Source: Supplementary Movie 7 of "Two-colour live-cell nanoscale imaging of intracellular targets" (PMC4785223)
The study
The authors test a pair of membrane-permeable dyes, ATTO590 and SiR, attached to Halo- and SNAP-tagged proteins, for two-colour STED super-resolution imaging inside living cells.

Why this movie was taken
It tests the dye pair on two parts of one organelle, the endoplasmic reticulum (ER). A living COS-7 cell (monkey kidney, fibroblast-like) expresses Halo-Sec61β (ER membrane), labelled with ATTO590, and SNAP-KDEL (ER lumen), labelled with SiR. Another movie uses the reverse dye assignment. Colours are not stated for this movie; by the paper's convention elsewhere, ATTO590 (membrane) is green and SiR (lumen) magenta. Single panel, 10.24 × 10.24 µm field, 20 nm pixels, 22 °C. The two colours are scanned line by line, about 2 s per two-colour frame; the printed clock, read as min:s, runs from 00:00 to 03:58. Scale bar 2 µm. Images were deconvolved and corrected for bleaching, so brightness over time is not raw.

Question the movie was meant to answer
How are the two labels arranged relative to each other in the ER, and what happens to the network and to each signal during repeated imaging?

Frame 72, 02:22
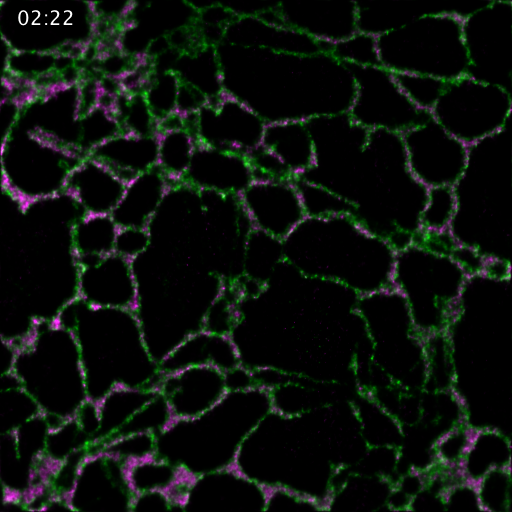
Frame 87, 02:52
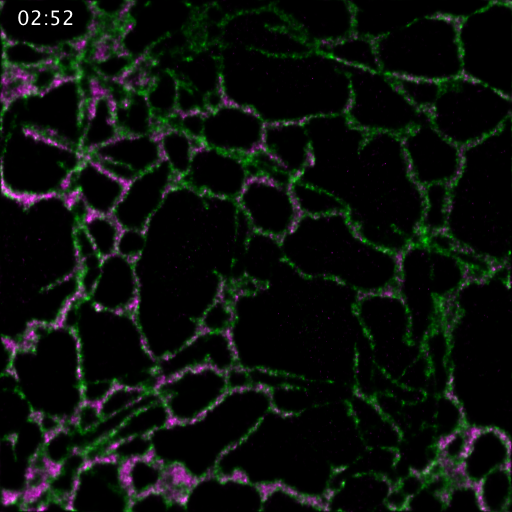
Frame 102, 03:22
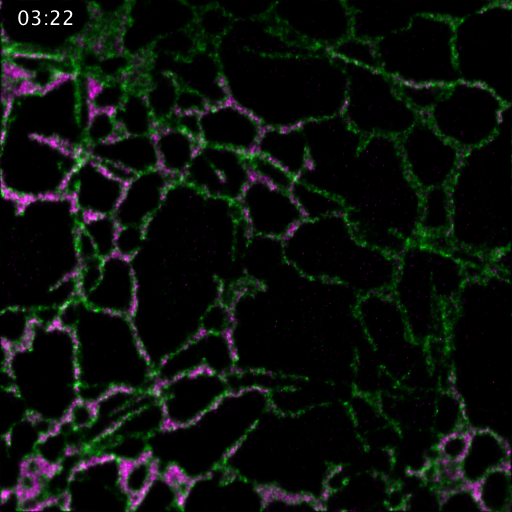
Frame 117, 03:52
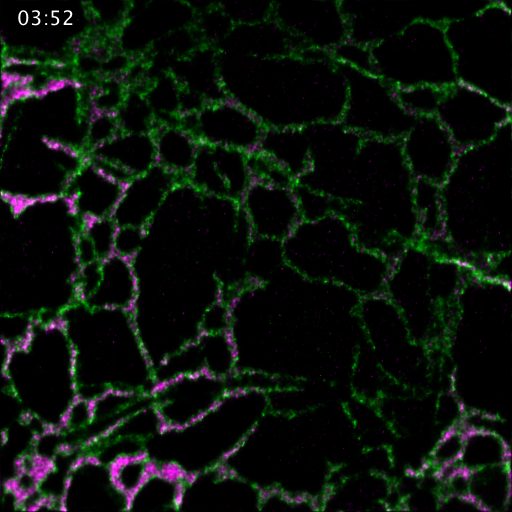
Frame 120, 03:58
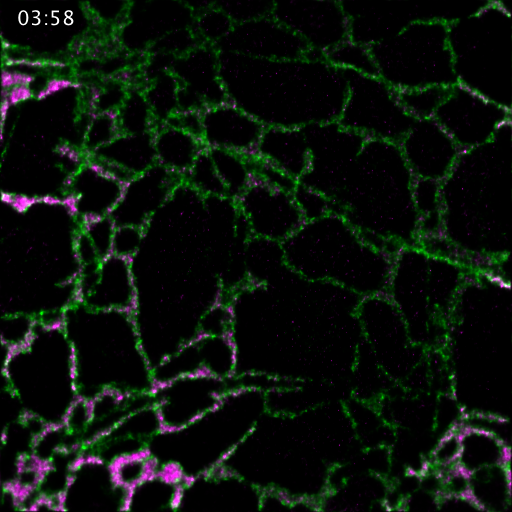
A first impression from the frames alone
Luminal KDEL keeps a border about 1 µm wide inside a membrane network that looks connected. Seen: from about 02:26 tubules on one side lose most KDEL while Sec61β still traces them, and KDEL-bearing and KDEL-poor tubules sit about 1 µm apart for tens of seconds. Established: soluble ER luminal proteins normally exchange over micrometres within seconds. Inference: if KDEL halves in about 30 s, a 1 µm steady border between bleaching and resupply needs an effective mobility of only a few hundredths of µm²/s, far below free luminal mobility. The lumen may be pinched or interrupted inside continuous-looking membrane, or the luminal protein may have become immobile (light-induced crosslinking or crowding). Uneven dye loss amplified by the correction is the dull alternative.

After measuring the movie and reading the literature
Parts of an ER network lose supply abruptly
In one cell imaged repeatedly by super-resolution, three patches of the ER network stopped holding their interior protein at three separate times, and one of the three partly refilled within a few seconds, which fits patches being temporarily cut off but does not show where or how.

The first reader saw luminal KDEL vanish from part of an ER network still traced by Sec61β, with a narrow border. The regional loss is real in this movie. The sharp border is weaker evidence than it looked: similarly steep steps on single tubules occur before the right-hand loss (22 of 315) and after it (41 of 418), probably from local mottling and tubule calibre. Only 1 of 3 hand-traced links gave usable late step fits.

What stands is the timing. In the right network KDEL is nearly steady, then falls from about 146-150 s with a half-time near 25 s. A small top patch breaks earlier, near 92 s, and the upper centre later, near 208 s. On non-overlapping blocks, 19 of 29 right-hand and 8 of 11 upper-centre blocks share their patch's onset. These are three patches of one cell.

Sec61β is not silent. My earlier map found no break only because its threshold excluded slow ones. A direct fit gives a small Sec61β break in the right box at 152 s, and 6 of 29 right-hand blocks break in that period at a looser cut. That fits some true separation of membrane. In the upper centre, 0 of 11 blocks show it.

The most informative event is a refill in one of the three patches. At frames 105-107 KDEL nearly doubles in 5 of 6 right-hand boxes across 3-4 µm, with Sec61β steady, while right-low stays empty. Immobile luminal protein is unlikely. The source is undecided: a right-edge tubule brightens first, but the central patch falls at the same time.

I favour patches losing luminal supply in turn and then bleaching alone (about 60%). The closure itself was not seen. Pinching inside intact membrane and severed tubules hidden by overlap are about equally likely: a Sec61β path is always found, but one tubule visibly loses contact near frame 72. The cause is untested, and damage by light is plausible. The left side also turns down after about 208 s, so a wider decline in supply contributes.

Repetition could not be tested: 0 of 2 movies opened, one too short and one without a luminal label. Figure 4 shows only an early state, and the figures and text read do not report the loss. Nearest opened work is reticulon-driven ER fission with lost KDEL exchange. What may be new is staggered loss and one rapid refill in a network that stays tubular.

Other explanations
1. Tubules truly severed, with overlaps mimicking junctions: about half of the 60%. For: Sec61β break at 152 s, contact lost near frame 72. Against: traceable membrane paths at every time tested; overlap in depth cannot be excluded.

2. Supply weakened gradually or far outside the field, without discrete closure (about 17%). For: early left-right gradient, late left-side decline, border sharpness not specific. Against: breaks beat a parabola by 109-126 BIC units in right, right-low, top-right and central; only 22 in top-mid.

3. Patch-limited leak or change in SiR brightness (about 10%). For: not excluded by colour. Against: same-patch refill. Hole background rises on both sides and does not decide.

4. Immobilised or crosslinked KDEL (about 5%). Against: fast refill over 3-4 µm.

5. Correction, deconvolution or clipping (about 5%). A per-frame gain cannot make patches fall and rise separately, but absolute rates are unreliable.

6. Focus or illumination (about 3%). Against: Sec61β changes far less than KDEL.

Thin tubules holding less lumen probably explain many local steps, but not the later fall in the same wide network.

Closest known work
Nearest opened: PMC6876568 (passages). Reticulon constricts and cuts ER tubules; loss of GFP-KDEL exchange by FLIP in fly muscle and tubule scission in COS-7. Same: luminal exchange lost by constriction or fission. Differs: overexpression, visibly fragmented ER.

PMC2668765 (passages): NMDA causes reversible neuronal ER fission, luminal continuity reduced by FRAP. Differs: stimulus, vesiculated ER, minutes.

PMC10432226 (passages): poorly connected COS-7 regions receive photoactivated membrane protein slowly. Differs: membrane protein; luminal proteins excluded.

PMC6314542 (passages): STED of SNAP/Halo-KDEL in COS-7; KDEL signal scales with luminal thickness.

PMC5102109: seen in search only, not opened.

Left as possibly new: staggered loss of supply in a still-tubular network in one cell, with one rapid partial refill.

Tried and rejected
My first statement that Sec61β shows no break (0 of 358) is withdrawn: the rate cut caused it. Border sharpness as evidence for a barrier is withdrawn: similar steps before and after. Low mobility from border width: not supported, given the refill. Hole background as a raw ruler: flat to about frame 50, then rising. Arc and left-control tracing: jumped between routes. Early border fits: poorly constrained. First onset map crashed. Central-to-right transfer: central loses about 70 units as right gains about 65 in frames 106-109, but central keeps falling and a right-edge tubule brightens first, so the source is undecided.

